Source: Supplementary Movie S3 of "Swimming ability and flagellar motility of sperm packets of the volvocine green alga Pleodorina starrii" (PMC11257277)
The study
The authors film and measure swimming and flagellar beating in three flagellated forms of a male strain of the green alga Pleodorina starrii: asexual colonies, sperm packets (bundles of small biflagellated male gametes) and single sperm.

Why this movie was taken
It follows a sperm packet over time, as part of the description of how packets and sperm behave. Sperm packets were induced by moving colonies to a mating medium without a nitrogen source. According to the methods, the strain for this type of observation was the unisex male P7 × P10 F1-14, an offspring of the main strain P7. Single panel, dark-field microscopy, 10× objective, no stain or fluorescent marker: cells and flagella look bright because they scatter light, on a dark background. No female colonies are mentioned for this recording. Playback is 2× real speed; the frame interval is not stated and no clock is printed. Many frames are repeats (about 349 distinct of 1047). Scale bar 50 µm.

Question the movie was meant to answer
What happens to a sperm packet, its cells and their flagella over time?

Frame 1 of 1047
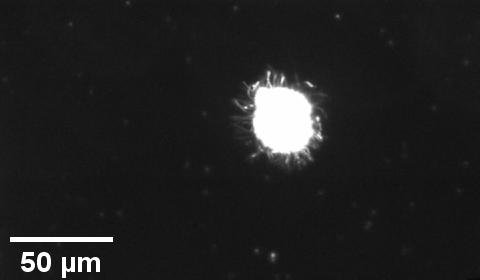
A sperm packet of *Pleodorina starrii* is a bundle of small biflagellate male gametes that swims as one unit. In related volvocine algae, a male cell starved of nitrogen divides repeatedly into such a bundle, and the packet normally swims to a female colony and breaks up there into single sperm. Each sperm carries two flagella, built on a microtubule axoneme whose dynein motors slide the doublets to bend it. While the sperm are bundled, their combined beating moves the whole packet. The recording asks how long the packet holds together and what its cells and flagella do, apparently without a female to trigger release.

At this moment the packet is still intact. The sperm bodies scatter so much light that they merge into one saturated mass about 30 µm across, so individual cells, eyespots and any remaining matrix cannot be resolved. Flagella project roughly 10 µm around nearly the whole outline, some sharp and some blurred, which suggests that many are beating, though a single frame cannot prove it. One corner of the mass bulges slightly, perhaps a sperm sitting proud of the bundle or simply the packet's orientation. No free sperm are recognisable; the faint specks nearby are much smaller than the packet and lack visible flagella.

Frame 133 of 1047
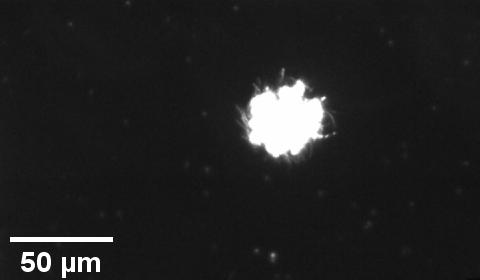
The packet is starting to come apart: its sperm are losing their hold on one another while still clustered. The bundle kept a smooth outline at first, then notches opened along its edge, and the rim is now divided into rounded lobes that are probably single sperm or small groups. The mass has grown from about 31 to 34 µm in mean diameter, as expected if cells spread apart. Early on the whole packet turned by about 50° in the image, carrying its bulge round, and then all but stopped. Flagella were probably still turning the bundle as one unit at first. The most prominent lobe later emerged near that bulge, so it may have been a sperm already loosening.

Whatever binds the sperm, matrix or cell contacts, is probably weakening, perhaps by enzymatic digestion, while beating flagella tug the cells outward; swelling or flattening could add to the widening. The flagellar fringe becomes shorter and patchier, surviving best on one flank. Advancing cell bodies could hide its bases. The packet may also have tipped from an end-on towards a side view, since packets seen from the side in this study carry their flagella on the leading half. Flagellar loss is therefore not shown. The packet barely travels, and no sperm has clearly swum free.

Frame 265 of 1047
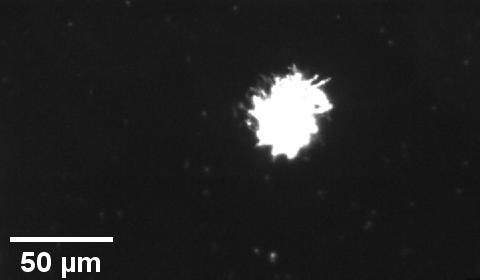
The packet keeps loosening, and its sperm now seem to move and turn against one another rather than staying locked in place. The rounded lobes gave way to a smoother rim, then to thick, tapered projections several micrometres long that changed position from moment to moment. Many are broader and brighter than the earlier flagella, so they are probably the ends of slender sperm sliding outward, though bundled flagella could look similar. The lobes were therefore a passing arrangement, not a steady first step toward separation.

Loosening became lopsided: one side frayed while the opposite side stayed compact, then grew toothed too. The mass is now longer than wide, roughly 42 by 39 µm including projections, and a small gap separates cells at one edge. Uneven weakening of the binding material, with flagella pulling in different directions, would explain this; rotation of the packet may contribute. Thin processes still fringe the frayed side, but no sperm has clearly swum free.

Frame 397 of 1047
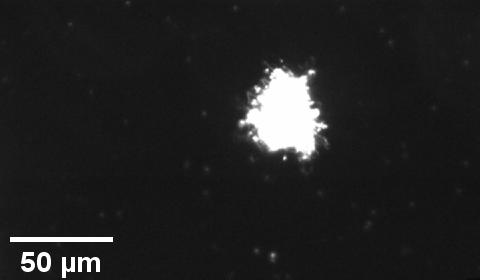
The sperm at the packet's surface are working looser while the core still holds, so separation is spreading around the rim rather than splitting the bundle. The side that frayed first breaks into small bright beads and fine filaments, and by the end similar beads fringe most of the outline, one apparently just clear of the mass. At 1–2 µm the beads are probably ends of slender sperm seen end-on, though curled flagella or matrix fragments would look similar.

The outline keeps changing, from rounded to oval to roughly triangular, and the edge gap shrinks and disappears. Sperm are therefore probably still shifting, pushed by flagella against weakened attachments; tumbling of the whole packet could contribute. Not every projection moves quickly: one pair held its place for much of the interval before vanishing, which fits slender cell ends or quiet flagella better than beating ones. Faint blurred filaments beyond the rim suggest that some flagella still move. The cluster stays nearly in place, and no sperm clearly swims away.

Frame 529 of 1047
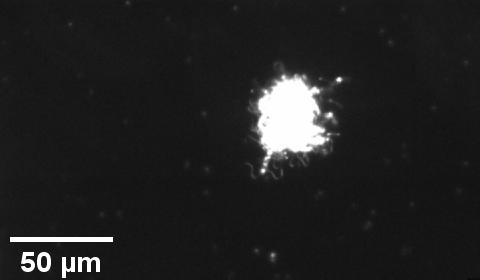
Sperm are now reaching well out of the packet while still anchored, so the loosening has gone from surface fraying to partial extraction of slender cells. A rod about 12 µm long and 3 µm wide lies along one side, then is no longer distinguishable. Later a tapered extension draws out about 15-20 µm, ending in a fine, flagellum-like thread, and it too is gone by the end. Sperm therefore probably slide out and fall back, or swing out of view as the packet turns, before their attachments fail.

By the end, a beaded column juts out with S-shaped flagella beside it, possibly one sperm's pair. Flagella clearly persist, and their curves fit bending waves, though beating cannot be timed here. The earlier beads may be bright spots within slender sperm rather than cells seen end-on.

Small gaps open briefly inside the mass, and its compact part ends somewhat smaller, perhaps through reorientation. One bead sits beyond the rim near a faint thread, but no sperm clearly swims free.

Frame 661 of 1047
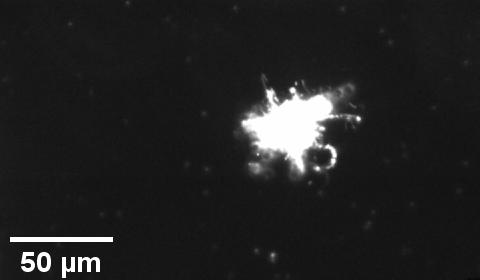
The sperm are now extending outward as slender cells around much of the packet, turning it into a star about 60 µm across that is still joined at its core. The beaded column seen before stays out for part of the interval while others appear on different sides. Several later draw together into thick corners, then separate into radiating arms. The beads line up along these arms, supporting the idea that they are bright spots within slender sperm, perhaps granules.

Thin, curved filaments flank the tips of some arms, fitting sperm held by their rear ends with their flagella facing outward, where beating could pull them free. The cell bodies also seem flexible: one process is hooked midway, and by the end another curls into an open ring about 11 µm across. This may be active bending, or a tethered cell bent by flagellar forces. An isolated bead appears briefly beyond the rim, but no sperm clearly swims away, so some attachments probably still hold.

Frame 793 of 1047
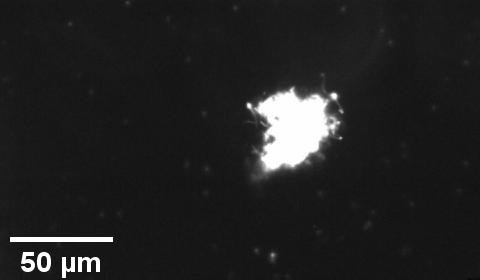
A first sperm has probably already left, out of focus. A faint halo appears at the packet's rim, enlarges and moves steadily outward and away, as a detached sperm would look when swimming out of the focal plane. Background specks stay fixed, so drift in a current is unlikely, although a stray cell passing behind the packet is not excluded because its detachment is hidden.

The other sperm have drawn back into, or folded against, a compact cluster, so the star of outstretched cells was a passing state. The open ring is lost early. Most arms then give way to a mass with two broad corners, later roughly triangular, and finally a notched body about 35 by 43 µm. Attached sperm probably still swing and slide among their neighbours, although tumbling of the packet could hide some of them.

Flagella persist: single wavy threads about 12 µm long appear on different sides. At the end, one bead about 3 µm wide bears two fine threads, which fits the flagellated end of a sperm facing outward, so some beads may be cell ends after all. No sperm is seen detaching in focus, and the core still holds.

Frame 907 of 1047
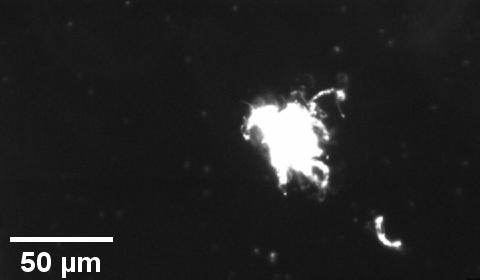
A sperm has now separated from the packet, the first release seen in focus. An earlier attempt failed: a slender sperm swung right out beyond the rim and looked almost free, but a thin strand briefly spanned the gap from its tapered end to the packet, and it ended folded back against the rim. On the neighbouring flank, a curved, beaded sperm then reached out from a projecting group of cells. It hung by a similar narrow neck with its flagellum pointing away, and it next lies free as an arc about 14 µm wide. The last hold on a leaving sperm is therefore probably at its rear, and beating flagella could strain it.

The freed sperm starts to circle almost at once. Its flagellated end leads it round clockwise repeatedly while the cell moves roughly 30 µm farther from the packet. Background specks stay put, so it is swimming rather than carried by flow. It twice looks short and compact, through curling or tilting, then reopens, so its body may be flexible even without a tether. Its beads lie along a single slender cell, supporting internal granules or other scattering structures for many of the beads seen earlier.

Release in focus is one cell so far. The core holds, while another arched cell extends with a bright tip and a flagellum-like thread, probably still attached by its rear.

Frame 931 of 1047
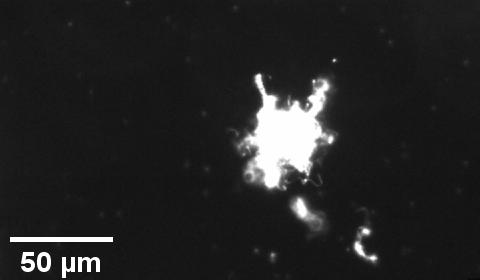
A second body has now left the packet, so release is repeating on the flank facing the first free sperm. A bright knob beside a tapered projection moves to the rim, detaches, and lengthens into a bent rod about 15 µm long with a flagellum at one end, finishing roughly 8 µm from the cluster. It is probably one sperm uncurling after losing its last attachment; one end blurs as it tilts out of focus, which may account for its thickness, though two cells are not excluded.

The first sperm circles persistently. Its flagellated end leads it through about three full clockwise turns, while its centre stays within a patch about 10 by 20 µm and ends only about 13 µm from where it began. A turn held in one direction for so long fits steady flagellar propulsion of a bent cell better than random tumbling, and explains why swimming brings it so little progress. The body still looks straight or compact at moments, so it also rolls or flexes as it goes round.

The core still holds. Two beaded arms stay extended on the opposite side late in the interval, probably still tethered sperm.

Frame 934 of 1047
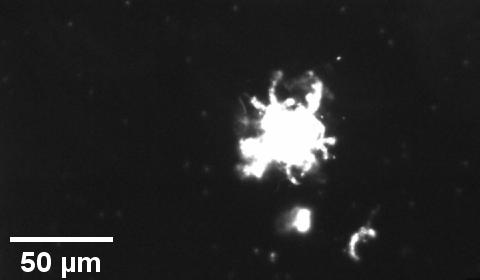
The second released body has shortened and thickened again, so its earlier lengthening was not a one-way uncurling after release. The bent rod is now a compact, very bright body about 8 by 12 µm with a blurred side, slightly farther from the packet. A flexible sperm folding up would look like this, as would a cell tilting toward the optical axis. Its bulk for such slender sperm keeps two cells attached together possible.

The first free sperm continues its clockwise turn, by roughly another 60°, with little net travel, and a faint thread still extends from its leading end, probably a flagellum. Volvocine cells swim flagella-first, so this fits continued circling.

At the packet, tethered sperm have rearranged within this single brief step: slender arms still stand out on the far side, while a curved process now projects on the releasing flank. Whether each arm swung or the whole packet turned cannot be settled. The core holds, and no third release is clear.

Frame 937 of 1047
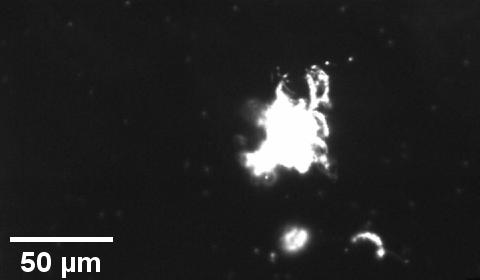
The first free sperm is reorienting with its flagellated end swinging round, now easier to follow because the thread stays at the same bright tip. That thread, about 12 µm long and almost certainly a flagellum, turns through roughly a quarter circle while the curved body shifts only a few micrometres. Flagellar force on a bent body would probably produce such turning with little progress, though rolling in depth could contribute.

The second released body moves about 10 µm farther from the packet, so its separation is secure. It defocuses, shows a short tail, then becomes an oval split by a darker line. This fits either one sperm folded on itself or two lying side by side, so the cell count remains open.

At the packet, tethered sperm rearrange again: arched, beaded cells, curved like the free one, now line one flank, and a 20 µm loop above them may be two sperm in parallel. The core holds, with no clear third release.

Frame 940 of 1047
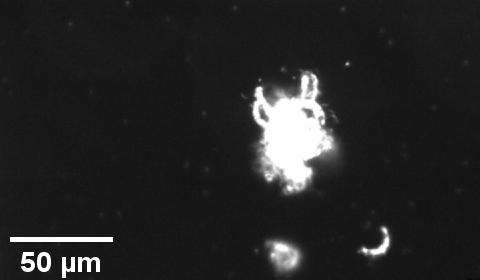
The first free sperm keeps turning in the same direction. Its arc rotates by roughly another 110-120° while its centre shifts only about 4 µm, and the flagellum-bearing tip leads round before its thread is lost from view. A sustained turn fits flagella driving a bent body in a tight circle better than random tumbling, although rolling could mimic part of it.

The second body travels about 10 µm farther in the same direction, blurring on the way, and reappears broader with a dim centre. One sperm curled into a loop would look like this, but defocus or two cells together are not excluded.

On the packet, the 20 µm loop briefly opens into diverging beaded limbs, then closes into a narrow pair, which supports two neighbouring tethered sperm over a single looped cell. Another sperm bows out across the cluster, leaving a gap beside the core, and fine threads show that flagella persist. The core holds, with no clear third release.

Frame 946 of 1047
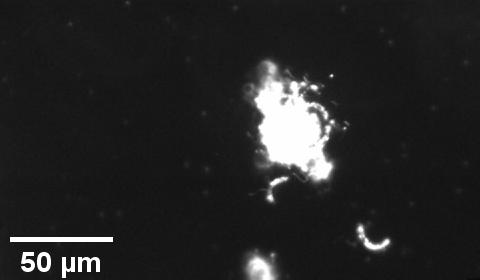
A third sperm now appears to have come off the packet, again from the flank that released the second. A straight process about 16 µm long first stuck out there with a short branch at its base. It then became a bent, slender body of similar length, separated from the cluster by about 5 µm. A fine thread, probably a flagellum, leaves its outer part. This fits a cell held by its rear end until its flagella pull it free, but a looped thread lies near the gap, so a residual tether is possible.

The first free sperm again turns, by roughly 75°, with little travel; its flagellum reappears at one tip, then is lost from view. The second body moves about 13 µm farther away and is leaving the field, its cell count unresolved.

On the packet, the narrow pair folds back or turns out of view. Curved, beaded sperm line one flank, and the core still holds.

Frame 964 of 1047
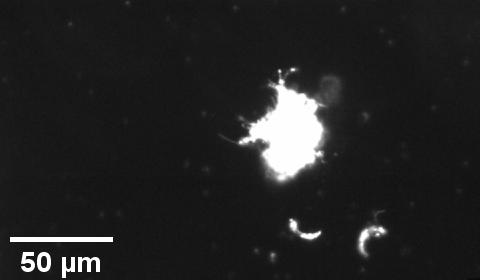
The third sperm's release is now secure. It has moved about 25 µm and lies nearly 20 µm from the packet with no visible connection, so the looped thread was not a lasting tether. Soon after leaving it shows two flagella at one end, the pair expected of a single biflagellate sperm. On the way it looks like a bright spot, a bent rod with one end blurred, a clump, a straight rod and an arc. A slender, flexible cell rolling through the focal plane would do this. The second body, now out of the field, could likewise have been one sperm.

The first free sperm still circles clockwise, but more slowly than before the second release. Its flagellated end leads it through rather more than a full turn while its centre traces a loop only about 10 µm across. The curved body, or unequal beating of its two flagella, probably keeps it turning; a nearby surface could contribute.

On another flank a sperm almost leaves: it projects as a blurred loop, looks briefly separate as a bright compact body, then lies against the rim again, so it was probably still tethered. Later a bright-tipped process bears a thin flagellum. The core holds, with no clear fourth release.

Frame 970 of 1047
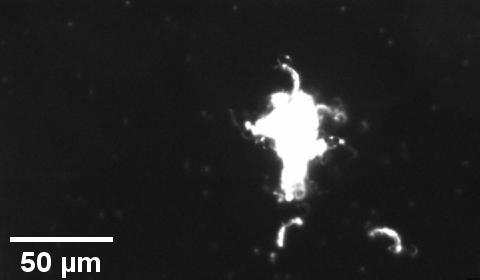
The packet is loosening on several sides at once, with whole groups of sperm now reaching out. The flank that released the second and third sperm first shows out-of-focus loops, then a column about 19 µm long and 12 µm wide, too broad for one of these cells. It is probably several sperm still held together, although the packet turning on its side would also make it look longer. A curved sperm about 14 µm long extends opposite, with fine threads at its tip, and beaded or ring-ended processes line a third side. A faint halo there gave way to a bright-tipped process, so it was probably a tethered sperm out of focus.

The third sperm turns by about 100° and the first by roughly 80°, both clockwise, while their centres shift only 7–8 µm. In each, the end with faint flagella leads and the body bends toward the turn, supporting circling linked to body curvature or unequal flagellar beating. The core holds, with no fourth release.

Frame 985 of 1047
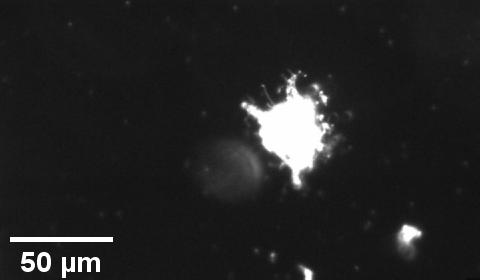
The packet's broad column does not break away as a group. It frays into beads and fine threads, then folds back or turns from view, leaving a compact core about 33 µm across with slender sperm around it. This weakens the idea of group release, and the column may have been mainly a passing alignment of tethered sperm. Dark gaps open briefly inside the mass while thin curved flagella persist at its rim.

A diffuse disc appears against the flank, develops rings and moves about 8 µm away. This is probably a sperm far out of focus, its 30 µm width being blur rather than cell size. A fourth release above or below the focal plane would explain it, but a passing cell is possible.

The first sperm reverses its turn. Its body appears almost straight, then shows its curve on the opposite side, and its flagellated end apparently swings round counter-clockwise before the cell foreshortens and blurs. A bent cell that rolled half over about its long axis would do exactly this. The turn therefore follows the body's curve as seen in the image, which supports curvature or a fixed inequality between the flagella as the cause.

The third sperm keeps turning clockwise through roughly a full turn, yet travels about 20 µm to the field's edge, a looped flagellum briefly visible, so turning can accompany net progress.

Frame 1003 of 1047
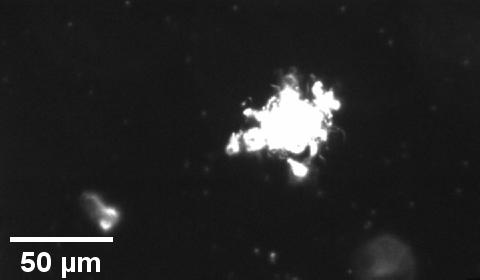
A fourth sperm has almost certainly left the packet: the blurred disc seen earlier sharpens into a slender, bent body about 20 µm long as it moves roughly 65 µm away. It shrinks steadily while approaching focus, confirming that its great width was blur. Its fairly direct outward course contrasts with the tight circling of the first sperm, although a body out of focus may hide turns. One end is bright and lobed, perhaps a folded cell or two together.

The first sperm makes the opposite change, swelling into a diffuse disc as it drifts about 15 µm, so it is probably leaving the focal plane. The third leaves the field.

The packet still changes shape quickly as tethered sperm reach out and fold back, fine curved flagella at its rim. A process about 20 µm long extends from one flank; a teardrop-shaped body then lies there across a narrow dark gap, possibly the same sperm starting to detach. Ring-like bodies protrude on a neighbouring flank, but the core holds.

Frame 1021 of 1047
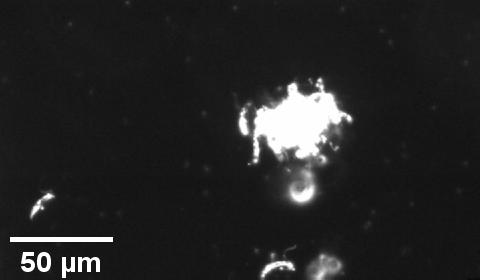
A fifth sperm has probably left the packet, on the flank where the teardrop-shaped body lay. A blurred body with a fine thread first hugs the rim there, then ends as a bright crescent about 12 µm wide and several micrometres clear. Whether it is the same cell is unclear, and a faint haze toward the packet leaves a residual tether possible.

The fourth sperm travels about 30 µm farther and sharpens into a thin, curved rod, so its lobed end was probably one folded or tilted cell rather than two. The first sperm drifts about 30 µm and comes partly back into focus. Near it, an arc-shaped sperm enters the field, its flagellated end leading it round clockwise. It is probably the third sperm circling back, because it comes in close to where that cell left.

Attached sperm still arch out and fold back at the packet. One curved body about 15 µm long now stands across a narrow gap beside a beaded arm, possibly detaching, but a single view cannot show release. The core remains.

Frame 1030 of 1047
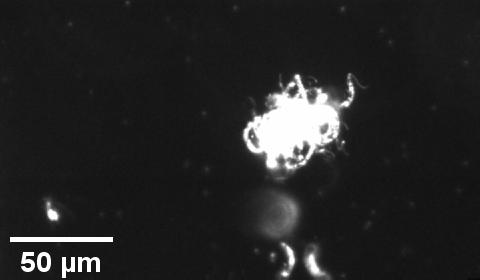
The fifth sperm's release is now secure, with no lasting tether visible. Its crescent swells into a diffuse disc while moving about 17 µm farther from the packet, so it is swimming out of the focal plane as well as outward.

The body suspected of detaching on the neighbouring flank did not leave: its gap closes, and the cells there form a loop against the rim, probably a bent sperm still held or neighbours touching. On the opposite flank, a beaded sperm about 16 µm long swings outward with a flagellum at its far tip and only a narrow contact at its base, probably close to release. Dark gaps now open among curved cells around much of the rim, though the core holds.

The fourth sperm has stopped its direct run. It shows fine threads, then foreshortens into a compact spot and shifts only about 6 µm, probably tipping along the optical axis. The sperm that recently entered turns clockwise by roughly 90° with little travel, like the other circling cells, while the first sperm comes back into focus as a curved body.

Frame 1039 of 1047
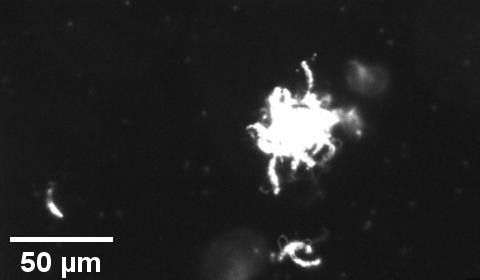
A sixth sperm has left the packet: the beaded cell that hung by a narrow base folds into a short, bright body, clears the rim and reopens as a curved shape. It ends as a diffuse disc centred about 20 µm away, so it is probably swimming out of focus as well as outward. A hazy body still touches that flank, perhaps another sperm in the act of leaving.

Two free sperm beyond the packet each turn clockwise by roughly half a turn with little travel, then meet or overlap in projection, with looped flagella visible. Several cells now share this circling, which favours a common cause, such as curved bodies or unequal flagellar beating. The fifth sperm moves about 30 µm farther out, and the fourth reopens into a curved rod almost in place.

On the packet, one tethered sperm stays extended throughout while another reaches out about 18 µm on the opposite side, flagellum at its tip. The rim loops open into separate processes, but the core persists.

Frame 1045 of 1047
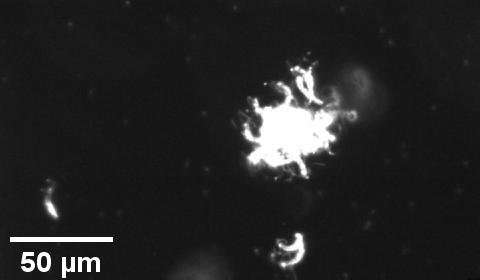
Release is still piecemeal as the recording nears its end: many sperm strain outward, but no seventh departure is clear. On the flank facing the sixth sperm, one extended cell folds away, leaving fine threads. A thicker process then appears and opens into two slender limbs about 22 µm long, almost clear of the core. These are probably two neighbouring sperm close to leaving together, although one looped cell is possible. Another tethered sperm bends, swings sideways and disappears against the rim, while a shorter one holds its position.

The sixth sperm fades near the packet without travelling farther, so its motion may now be mainly in depth. The hazy body beside it cannot be followed. The two free sperm that met stay together while changing shape, which favours contact or entanglement over passing overlap. The fourth barely moves although its flagella change shape, perhaps because it sticks to the glass.

A core about 38 µm across persists, so sperm loosen and leave over an extended period, with no female visible, and separation remains incomplete.

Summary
A sperm packet is a bundle of slender biflagellate male gametes held together by matrix or cell contacts. Its combined flagellar beating normally moves the bundle as one unit, and intact packets filmed in the same study swim steadily across the field. Here the packet begins compact and fringed with flagella (frame 1), turns by about 50° and then stops, barely travels, and gradually comes apart. Its rim becomes lobed by frame 133 and frays unevenly by frames 265–397. Sperm then reach out while still anchored, forming a star about 60 µm across (frame 661), but this partly reverses by frame 793. Weakening attachments and flagellar pulling probably drive the loosening together.

A faint, widening halo leaving the rim after about frame 719 is probably a first sperm departing out of focus. The first release seen in focus comes at about frame 867, after another sperm had swung out on a thin strand and folded back (801–827). Five more clear releases follow singly: the second by 931, the third by 946–964, the fourth by about 1003, the fifth by 1021–1030 and the sixth by 1039. Freed sperm are slender, curved cells that keep their flagella. Some circle tightly, while others move away or out of focus. At frame 1045, a core about 38 µm across persists with many sperm still extended. The frame interval is not stated, so these stages cannot be given in seconds.

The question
The movie answers this partly. It shows clearly that the packet dissociates gradually: its sperm loosen from the rim (frames 133–397), extend and fold back while tethered (529–861), then leave one at a time, probably from about 719 and clearly from 867 to 1039. The cells change from an unresolved mass to slender, bending bodies. Flagella are not simply shed at dissociation: they fringe the intact packet (1), appear on tethered sperm (529, 793, 853), and extend from free ones (877, 937, 1045), where they lead the cell round. One freed sperm shows both of its flagella at one end (947).

Whether beating changes is not answered, because individual waveforms and frequencies cannot be followed. Complete separation is not seen, as the core remains at 1045. The binding material and the release trigger are not visible either.

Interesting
1. *Sperm bodies are strongly curved and change their apparent shape.* A tethered cell curls into a ring (661), and free sperm arc, look compact and reopen (867–964). Bending could help cells work loose. I am confident of the curvature but less sure of active bending: rolling and flagellar forces contribute, and in the study's slowed recording of one free sperm the hooked body keeps its shape while its flagella beat. High-speed imaging at higher magnification, comparing normal sperm with deflagellated sperm or sperm treated with cytoskeletal inhibitors, would test for active bending.

2. *Free sperm circle, mostly clockwise in the image.* The first does so almost from release (about 877), making about three turns between 907 and 931, and others follow (947–1039). It apparently reverses once, when its curve flips to the other side (971–979), as a bent cell rolling half over would. Curved bodies or unequal beating of the two flagella therefore seem likely causes; a nearby surface may favour one face. Few cells were followed and image mirroring is unchecked. Three-dimensional tracking near and far from glass, with beating recorded for each flagellum, would separate these causes.

3. *Release proceeds with no female visible and bunches late.* Attachments may weaken on a timed programme, with early departures perhaps loosening neighbours. Leaving cells hang last by a narrow neck (809, 851), probably at their rear. This is tentative: it is one packet, and a chemical cue or stress from mounting or illumination is possible. Time many packets with and without female-conditioned medium, protease inhibitors and reduced light.

